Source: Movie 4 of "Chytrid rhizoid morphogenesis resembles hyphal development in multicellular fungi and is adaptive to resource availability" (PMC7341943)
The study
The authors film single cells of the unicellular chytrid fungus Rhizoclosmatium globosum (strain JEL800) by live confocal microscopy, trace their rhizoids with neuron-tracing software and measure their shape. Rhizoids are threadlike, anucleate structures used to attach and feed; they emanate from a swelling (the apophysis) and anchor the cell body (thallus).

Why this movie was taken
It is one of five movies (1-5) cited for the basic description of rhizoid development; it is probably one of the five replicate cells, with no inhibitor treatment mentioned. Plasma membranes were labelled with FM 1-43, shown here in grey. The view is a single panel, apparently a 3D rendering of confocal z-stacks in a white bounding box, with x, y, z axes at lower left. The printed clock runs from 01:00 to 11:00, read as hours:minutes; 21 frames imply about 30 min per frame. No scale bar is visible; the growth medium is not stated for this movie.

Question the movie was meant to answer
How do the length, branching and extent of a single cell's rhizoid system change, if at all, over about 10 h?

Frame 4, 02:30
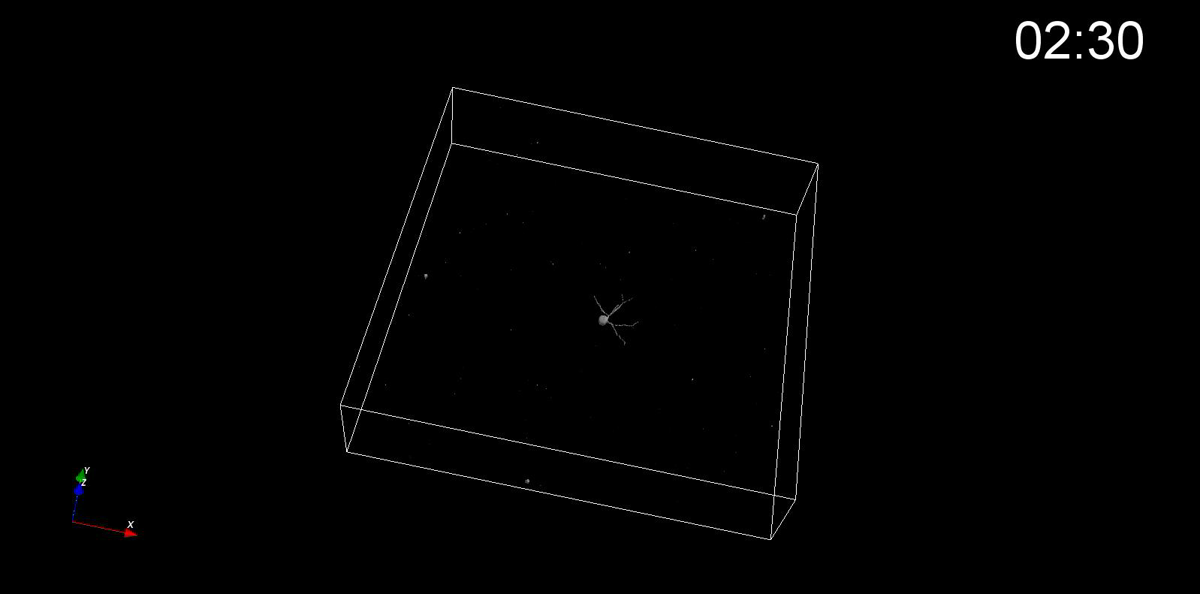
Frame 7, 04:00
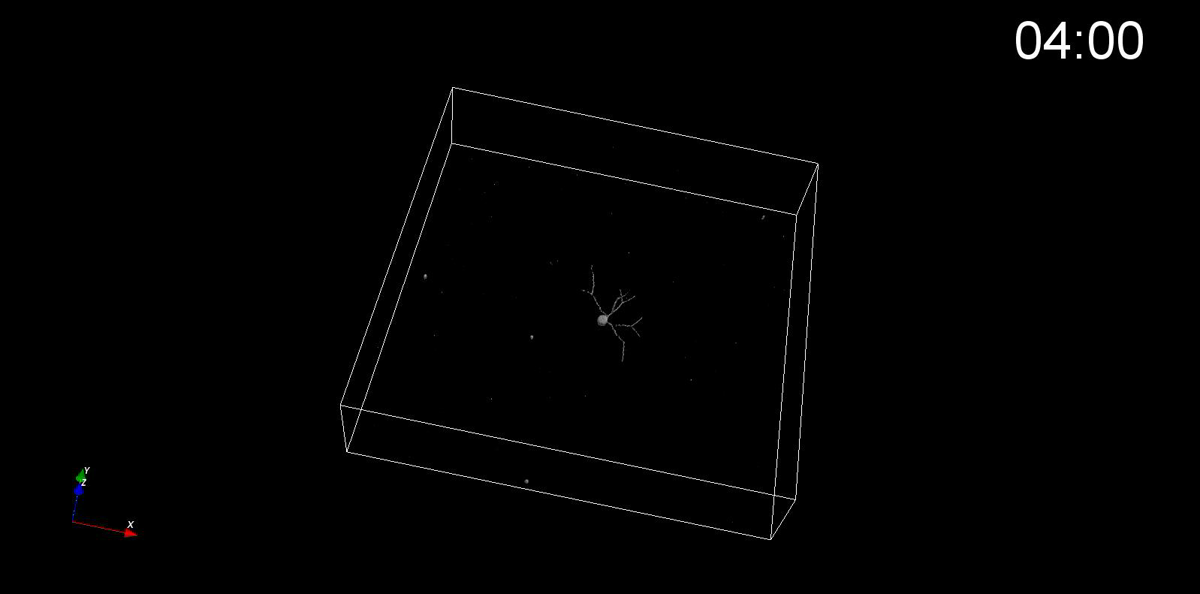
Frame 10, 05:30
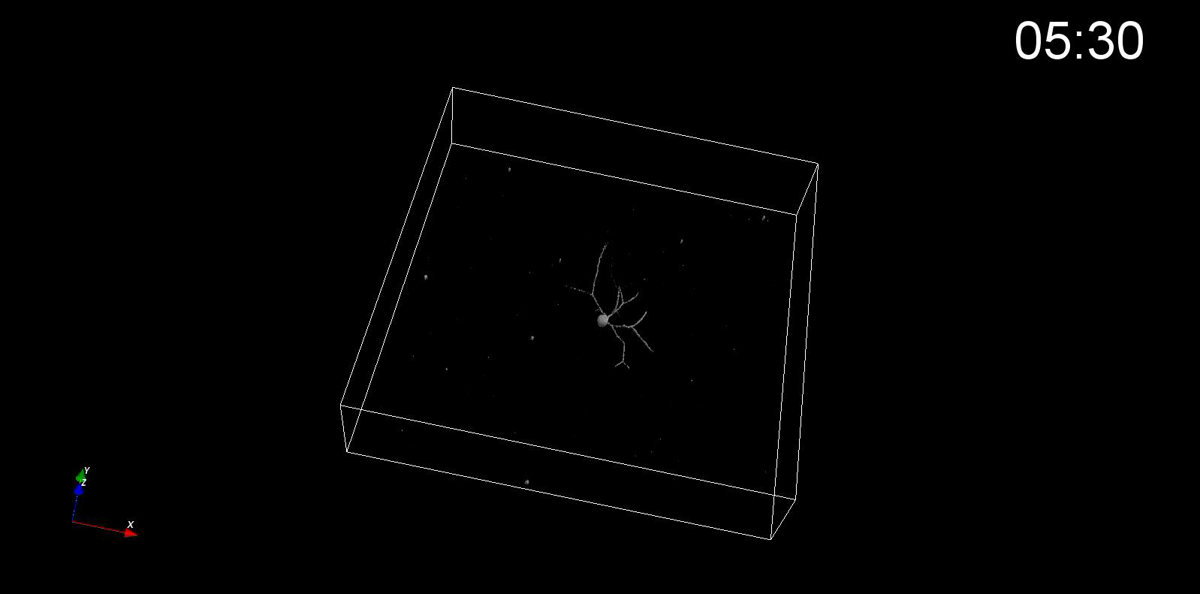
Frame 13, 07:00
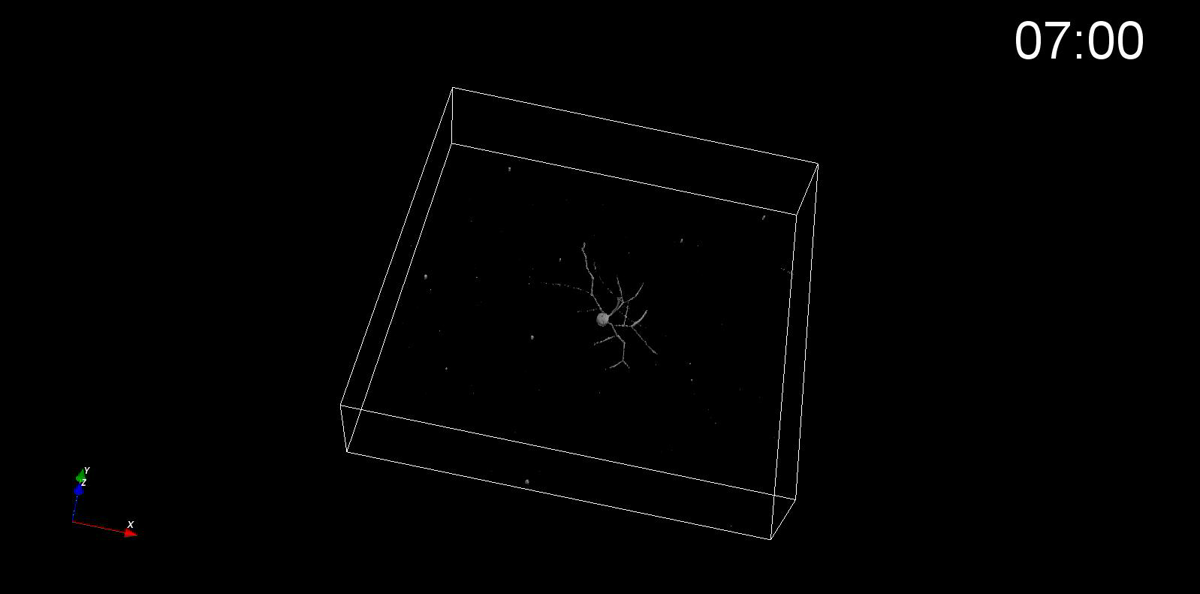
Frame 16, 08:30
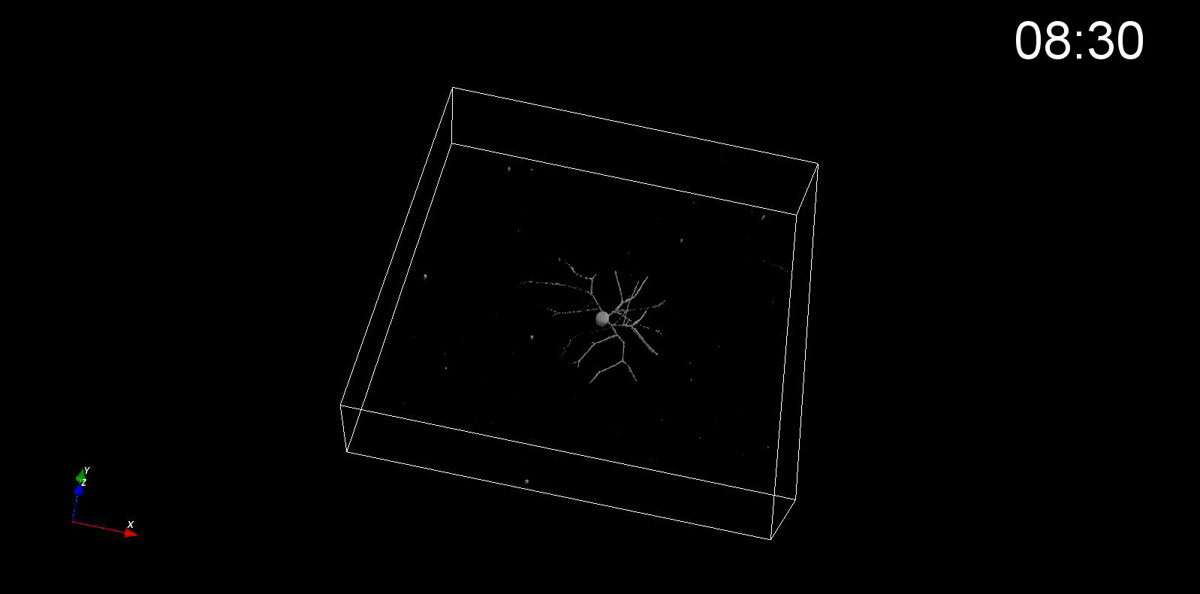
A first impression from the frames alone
Lateral branches start on several separate segments at about the time several leading tips slow. Seen: within about one or two intervals (05:30-06:00), small projections appear on at least three separate older segments, and most lengthen into branches by 07:00. Over the same period the symmetrical fork hardly advances, the other fork's ends gain little, and the youngest rhizoid's long arm reaches its greatest extent. Inference: the cell may switch from extending at tips to branching behind them, through a shared signal from the thallus or through weakened tip dominance. Earlier notes treat the pauses and the laterals separately; their coincidence across rhizoids is the new point. The sister arm keeps extending, so any switch is partial, and this is one cell.

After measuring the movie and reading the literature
Side branches appear while some rhizoid tips pause
In one young chytrid cell, four side branches started on separate older threads within an hour while three of seven tracked tips paused or stopped, but the other tips did not all slow, the number of branches is no more than steady branching predicts, and sister cells give no good evidence of a cell-wide switch.

The chytrid feeds through branching anucleate threads, and the question was whether this cell changes at about six hours from extending tips to branching behind them. The decisive tests, 3D tracing of the raw stacks and tip ablation, cannot be run here, so no cause is tested.

The branching is real. Four projections appear at 05:30-06:00 on separate older segments. Two of the four rise measurably from background in one interval; the other two sit on existing signal and were timed by eye. Drift is about a pixel.

The slowing is mixed. Three of seven tracked tips fall below half their earlier speed between 05:30 and 07:00. One resumes; the two ends of the right fork stop at different times and hardly move again by 09:00. A fourth slows a little, and three hold or gain speed. The long upper-left arm swings, so its reach is not growth.

Some measurements favour the first reader. Near-zero steps exceed chance at 05:30-06:30 (9 against 6.0, P=0.03), six of seven tips are still in the interval ending 06:30, and traced length barely rises in that step. But the excess depends on cut-off and one-pixel error, and the mean step dips only from 3.7 to 2.7 pixels (P=0.17), although a forced stop is detected. This stall follows the first laterals, so it does not suit slowing as their trigger.

There is no unusual burst: four births against 3.1 expected from rhizoid length (P=0.37), with more at 08:30-09:00. Births were read in projection.

In four sister cells, 2 of 10 tracked tips fall below half speed at the same clock time, three slow less and five do not slow. Movie 2 is the partial match, with several new laterals and both tracked tips slowing; Movies 1 and 5 branch while main tips extend.

The paper reports dominant lateral branching, continuous growth and a growth unit that rises for six hours and then stabilises, and suggests apical dominance. Its mean curve is smooth here. Podospora has a similar early extension phase before lateral branching. What remains unreported is the pausing of individual tips in this cell.

My reading is that tips pause independently while branches arise in proportion to length, and the two overlap by chance (about 75%). Loss of threads from the imaged depth or contact with the dish may explain some stops. A partial shared switch is unlikely (about 10%) but not excluded.

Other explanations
1) Partial switch from tip extension to branching by a shared signal or weaker tip dominance, about 10%. For: four laterals on separate rhizoids, stall excess P=0.03, Movie 2. Against: no birth cluster (P=0.37), mean dip P=0.17, 3 of 7 tips not slowing, 2 of 10 sister-cell tips below half speed. Mechanism untested.
2) Projection, loss from the imaged depth, contact with the dish, or threshold as main cause of the pauses, about 15%. For: E-fork ends stay nearly fixed to frame 17; the long arm swings; rhizoids are dotted. Against: the S fork resumes; E and S laterals rise from background. It cannot be settled in these renderings and may explain some tips under any reading.
3) Gradual developmental change, with branching catching up with length near 6 h. Compatible with the main reading: the paper reports the growth unit rising for 6 h and then stabilising, but the mean curve is smooth.

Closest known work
Nearest: PMC7341943 (opened), the source: same cells; dominant lateral branching, growth unit stabilising at about 6 h, suggested apical dominance. Left as new: only per-tip pauses in one cell beside four lateral starts, not shown to be coordinated.
PMC10213032 (opened, passages): Podospora anserina; extension phase of about 6 h, then lateral branching appears and density stabilises. Same kind of transition; differs in being a hyphal network, measured by density, not tip pauses.
PMC7035296 (opened, passages): Podospora; apices and nodes per length reach a minimum after a few hours, then exponential growth. Different organism, no per-tip pauses in the passages read.
PMC8887899 (opened, passages): R. globosum atlas; nothing found on branch timing.
Other hits were judged by title and opening only. Trinci's work was seen only as cited and redrawn in the source.

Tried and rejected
Drift (rejected). Laterals present earlier below display level (rejected for 2 of 4, unresolved for 2). Birth cluster (P=0.37; two-frame scan P=0.997). Synchronous dip (P=0.17 by mean; P=0.03 by stall count, fragile). Skeleton length as proof of a stall (dotted rhizoids give jumps in every movie). Slowing at the same clock time in sister cells (2 of 10 tips below half speed). Tip compensation (weak).

